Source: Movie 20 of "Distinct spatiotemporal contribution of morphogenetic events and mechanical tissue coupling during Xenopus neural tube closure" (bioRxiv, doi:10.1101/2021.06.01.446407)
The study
The authors film living Xenopus laevis embryos at neurula stages by confocal microscopy, track single cells, and disturb chosen tissues with morpholinos or light-triggered ATP release. They ask what cell behaviours within the neural plate, and the surface ectoderm beside it, each contribute to closing the neural tube.

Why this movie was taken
To compare the surface ectoderm in two embryos, control (left panel) and Vangl2 morphant (right panel). Vangl2 is a planar cell polarity protein; its morpholino was targeted to the neural plate to inhibit convergent extension (narrowing and lengthening by cell intercalation) there. The neural plate midline lies towards the right side of each panel. One fluorescent signal is shown in cyan and appears to outline cells; the legend does not name the marker (membrane-GFP is used elsewhere in the study). Labelling is patchy, so dark areas may be unlabelled cells. Frames are 3 min apart; 42 frames. No clock or scale bar is visible in the frames checked, and the exact starting stage is not stated.

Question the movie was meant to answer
How do surface ectoderm cells behave over time in each embryo, and does this differ between control and Vangl2 morphant?

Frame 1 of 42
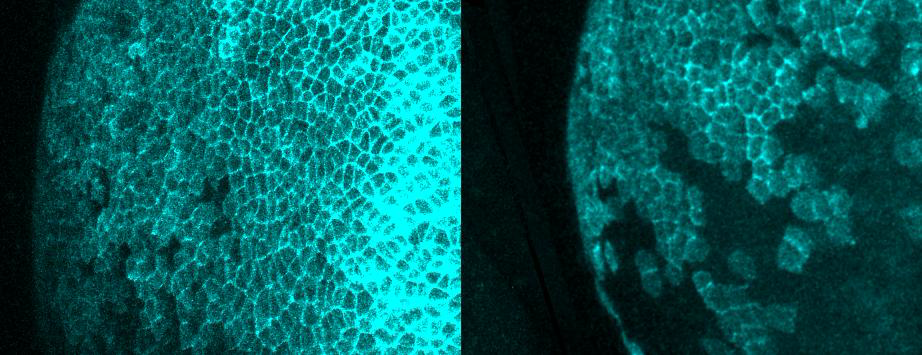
The embryo's dorsal surface is one continuous epithelium: neural plate toward the midline, surface ectoderm on the flank. In Xenopus generally, neural plate cells intercalate mediolaterally under planar cell polarity control, narrowing and lengthening the plate, while apical constriction bends it. The surface ectoderm, joined to the plate's edge, must move or spread medially to cover the closing tube. It could be pulled by the plate or move by its own forces. Knocking down Vangl2 in the plate should separate these: if ectoderm depends on the plate's convergence, its medial advance should falter in the morphant.

At this moment both sheets are intact. In the control, the labelled membranes outline closely packed polygonal cells from flank to midline, some slightly elongated near the more brightly labelled medial territory. That brightness saturates, so it probably reflects uneven inheritance of the label and cannot be read as junction strength; where the plate border lies is also uncertain. In the morphant, labelled cells form patches and small islands, with a compact polygonal group on the flank and scattered cells nearer the midline; the dark areas between are most likely unlabelled cells, not gaps. One frame shows no movement, so these cells and islands serve as starting landmarks.

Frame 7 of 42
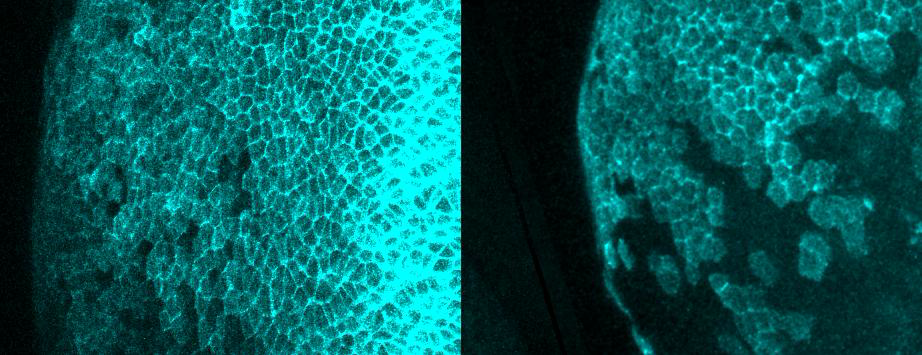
The control flank ectoderm is advancing toward the midline and, at the same time, being drawn along the body axis beside an extending plate. In 18 minutes cells on the flank move medially by about one cell width, while those beside the brightly labelled plate move medially by half that or less. The same medial cells slide headward by about two cell widths, and the outermost flank cells hardly slide at all. The flank outline barely moves, and cells farther headward slide more, so the sheet lengthens by about a tenth. This is what a narrowing, lengthening plate would do to an ectoderm joined to its edge. Neighbours largely stay together, so the sheet deforms rather than mixes.

In the morphant, islands and patches move medially by about one cell width and keep their arrangement, with almost no axial sliding or stretch. Part of the flank outline shifts the same way. In the paper's whole-embryo view of this embryo (Movie 5) the midline moves the same way too, so much of the advance is movement of the whole embryo. It is too early to say whether ectoderm movement depends on plate convergence.

One small cell in the bright morphant group flashes bright in this frame without having shrunk steadily beforehand, so I do not read it as apical constriction.

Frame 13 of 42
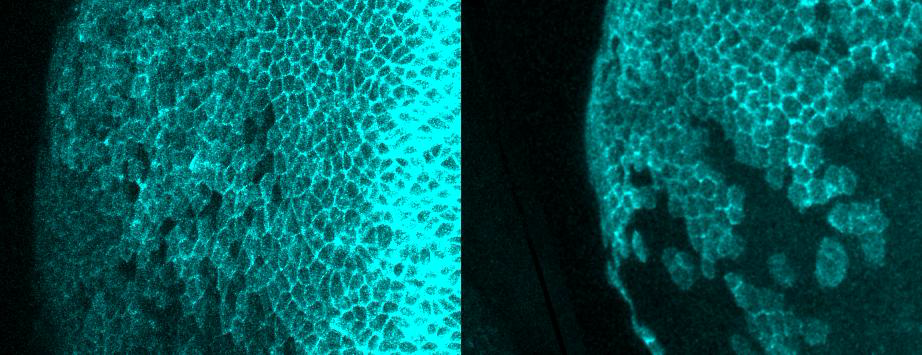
The surface ectoderm keeps moving medially in both embryos, but the control sheet clearly deforms while the morphant sheet travels almost as a unit. In the control, unlabelled cells on the flank move toward the midline by a little over a cell width. They also slide headward, and this slide grows from almost nothing at the flank edge to more than two cell widths beside the plate. The sheet is now about a fifth longer along the axis than at the start, and the more medial unlabelled patch narrows and lengthens in the same direction; stretched cells or local rearrangement could produce this.

In the morphant, the islands advance by about one cell width with little axial sliding and no axial stretch. Their order and the chain of labelled cells below the bright group persist, so neighbours stay attached. The flank outline also shifts medially by about 40% of that distance. In the whole-embryo view of the same embryo the midline and the opposite side near the head move the same way, leaving a smaller true advance. The missing axial stretch would fit reduced plate elongation, but embryo orientation could contribute.

The morphant cell that flashed bright is still present afterwards with an open apical face, so it neither ingressed nor left the sheet.

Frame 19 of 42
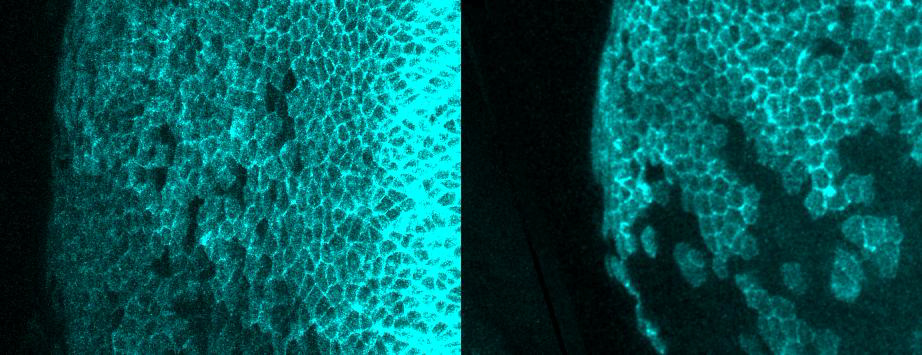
The surface ectoderm in both embryos keeps advancing as attached sheets, and the clearest difference is still axial. In the control, unlabelled cells toward the flank move medially by about one and a half cell widths, those beside the plate by little more than half a width, so the sheet is narrowing most where it meets the plate. The medial cells slide headward by nearly two widths. A group of unlabelled cells nearer the flank becomes a thin strip along the axis, and the sheet is now about a third longer than at the start. The control's flank outline also shifts medially by roughly 40% of the flank cells' displacement, so drift or rolling adds to their apparent advance.

In the morphant, islands advance by about two thirds of a cell width near the flank edge to one width medially. This lag at the edge fits the foreshortening of a curved flank and need not mean stretching. Medial islands slip tailward and flank islands slightly headward, as shear or rotation would produce, with little axial lengthening. Medial movement therefore continues despite Vangl2 knockdown in the plate, but much of it is still shared with the midline in the whole-embryo view.

One labelled morphant cell at the tip of the bright group condenses within a few minutes to a compact bright spot and stays so for the last frames, perhaps constricting or rounding for division.

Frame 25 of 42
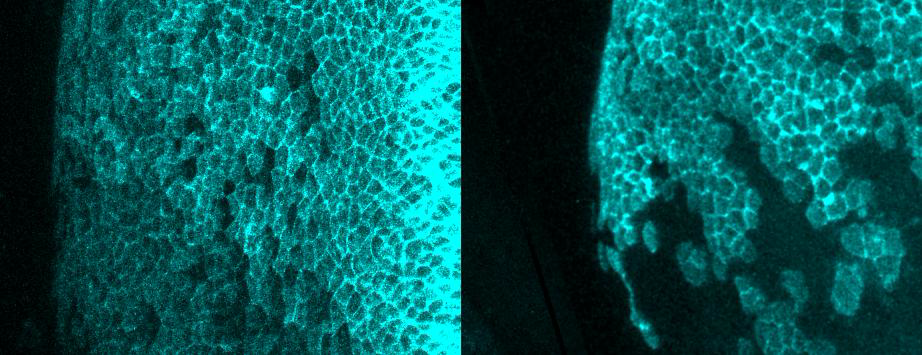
The two embryos now diverge in medial movement as well as axial shape. In the control, the surface ectoderm keeps converging on the plate: unlabelled cells toward the flank advance by about one and a half cell widths or slightly more, those nearer the plate by a little over one, and the flank outline hardly moves. The trailing cells gain on the leading ones. The headward slide weakens to about one cell width near the plate, yet the sheet goes on lengthening, so it is narrowing and extending together. Labelled cells also come to separate parts of once-continuous unlabelled patches, so local neighbour exchange is likely; division or cells emerging from the deep layer are alternatives. One brightly labelled control cell condenses to a compact spot, perhaps constricting or rounding for division.

In the morphant, medial movement stops within about six minutes at the start of this interval, and the islands then advance by only a tenth to a fifth of a cell width, while medial ones slip tailward. The drift of its flank outline stops at the same time, and in the whole-embryo view the sideways movement of its midline stops too. The abrupt halt is therefore mainly the end of whole-embryo movement. What it uncovers, a very weak approach of ectoderm to midline, is what weak plate convergence would give. The condensed morphant cell remains compact and bright among its neighbours.

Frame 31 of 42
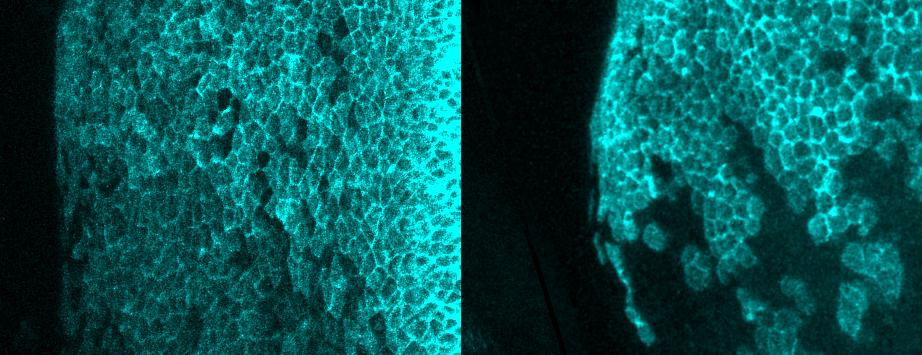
The control surface ectoderm keeps converging on the plate while the morphant's medial advance stays nearly stalled, so the divergence now spans two successive intervals. In the control, unlabelled cells toward the flank advance by nearly two cell widths and those nearer the plate by about one and a half, and most slide headward by up to one and a half. The trailing cells again gain on the leaders, and the sheet is now about half as long again as at the start. The flank outline hardly moves, but the whole-embryo view shows both flanks also sharing some motion in one direction, so perhaps a third of this advance is the embryo rolling. One unlabelled patch is further subdivided by labelled cells, while cell elongation has almost stopped increasing; both favour local intercalation over further cell stretching, though neither proves it.

In the morphant, the islands move medially by only about a fifth of a cell width, while the most medial slip tailward by most of a cell width, again opposite to the control. With the embryo now nearly free of sideways drift, the persistent stall strengthens the case that plate convergence helps draw the ectoderm inward, though the ectoderm's own forces remain untested here.

The compact bright control cell travels with its neighbours and fades near the end; ingression is possible, but no division or exit is resolved. Its morphant counterpart stays bright.

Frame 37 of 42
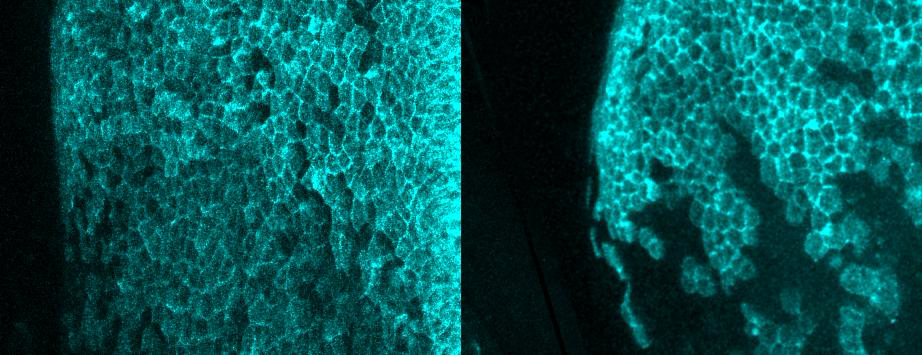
The control surface ectoderm is still being drawn toward the midline, while medial advance in most of the morphant flank has stopped. In the control, unlabelled cells advance by roughly two cell widths in 18 minutes, and slide headward by half a width near the flank to nearly two beside the plate. The flank outline stays in place, which excludes a sideways shift but not rolling; in the whole-embryo view about a third of this advance is shared by the opposite flank. Axially elongated unlabelled cells now come into view along the flank, suggesting that more lateral ectoderm is being recruited, although curvature foreshortens them. Trailing cells still gain modestly on the leaders, so transport of a connected sheet is combined with continued narrowing and lengthening.

In the morphant, flank islands keep their arrangement with almost no medial displacement, and medial islands slip tailward by about two thirds of a cell width or more, opposite to the control. Only an unlabelled patch farther headward still edges medially. Part of this slip is a slow clockwise turning of the sheet, and part is a tailward movement of the medial tissue relative to the flank. The ectoderm therefore remains mobile but is hardly directed toward the midline, probably because the plate converges less; these frames do not test autonomous ectodermal force. The compact bright morphant cell dims toward the end without a resolved division or exit.

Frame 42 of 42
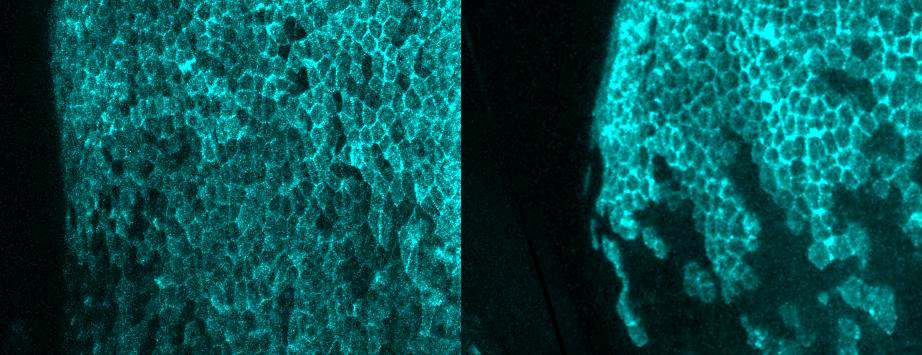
The control surface ectoderm is still moving toward the midline at the end of the movie, with no sign of slowing. Over these 15 minutes its cells advance by about two cell widths and slide headward by about one, while the flank outline hardly moves. In the whole-embryo view roughly 40% of this medial speed is shared by the opposite flank, so rolling of the embryo now inflates it. Cells that started nearest the flank still gain on those ahead, while the leaders travel together. Across the two hours the tracked control ectoderm has narrowed by at least a fifth and lengthened by about 70%. The brightly labelled medial territory retreats out of view as ectoderm follows it. Near it, several cells are tapered along the axis, a shape that axial stretch or local rearrangement could produce.

In the morphant, the flank islands keep their arrangement and barely advance, and the medial islands slip tailward by about half a cell. Its flank ectoderm has hardly narrowed and has lengthened by less than a tenth. Its thicker, brighter outlines may reflect focus or signal changes, not stronger junctions.

Overall, sustained convergence and axial stretch of the ectoderm appear to need Vangl2-dependent plate convergence. This agrees with reports that its medial movement is passive and driven by plate remodelling (PMC9868421). One embryo per condition cannot exclude some autonomous ectodermal force or a difference in stage or orientation.

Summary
The neural plate and surface ectoderm form one connected epithelium, so narrowing of the plate can draw the flank toward the midline and its lengthening can stretch the flank along the axis. Both happen in the control. Throughout the movie its ectoderm advanced medially, by about one cell width per 18 minutes at first and about two at the end. It also slid headward, most beside the plate. By 123 minutes the tracked sheet had narrowed by at least a fifth and lengthened by about 70%. The morphant's islands advanced about one cell width per 18 minutes until about 54 minutes (frame 19), then stopped within some six minutes, while medial ones slipped tailward. The paper's whole-embryo view of the same two embryos (Movie 5) shows that most of this early morphant advance was shared by the midline, so the abrupt stop is mainly the end of whole-embryo movement. The morphant's inward component was smaller than the control's from the start and declined, and its flank hardly changed shape. The simplest model is that Vangl2-dependent plate convergence pulls the ectoderm. Tension was not measured, so that remains an inference.

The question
The movie answers this partly. Behaviour clearly differs between these two embryos: control ectoderm converges on the midline and extends along the axis, whereas morphant ectoderm keeps its arrangement, hardly deforms and, once whole-embryo drift ends, hardly advances. Frames 25, 31 and 37 show this best; frames 1–19 look similar in medial displacement but already differ in axial stretch. In the whole-embryo view the control plate narrowed to about 45% of its starting width and the morphant's only to about 70–75%, with much smaller differences at first, so ectoderm movement follows plate narrowing in both. This agrees with reports that the medial movement is passive and driven by plate remodelling (PMC9868421). It does not prove it: there is one embryo per condition, stage and orientation may differ, and leakage of the morpholino into ectoderm cannot be excluded.

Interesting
1. Control ectoderm appears to double its medial speed, but both flanks increasingly share motion in one direction, reaching about 40% of the speed in the last 15 minutes. The flanks still seem to close on each other faster with time, as the plate narrows faster. I am moderately confident of the trend and unsure of its cause. Track stage-matched embryos in three dimensions and cut the plate–ectoderm border by laser at different times.

2. Control cells elongate along the axis until about 72 minutes, then stop elongating although the sheet keeps stretching. Labelled cells come to divide unlabelled patches at about 54–90 minutes. Stretch may therefore be relieved by neighbour exchange; division or emergence of deep cells, as known for multiciliated cells in *Xenopus* skin (PMC12274442), are alternatives. Confidence is low to moderate. Label deep and superficial layers differently, with a nuclear marker, and follow individual junctions.

3. Single cells condense to bright spots in both embryos: one in the morphant (about 48–105 minutes) and one in the control (about 69–90 minutes). Persistence for tens of minutes makes division rounding alone less likely; constriction, ingression or extrusion are possible, and confidence is low. Image in depth with myosin, histone and caspase reporters.

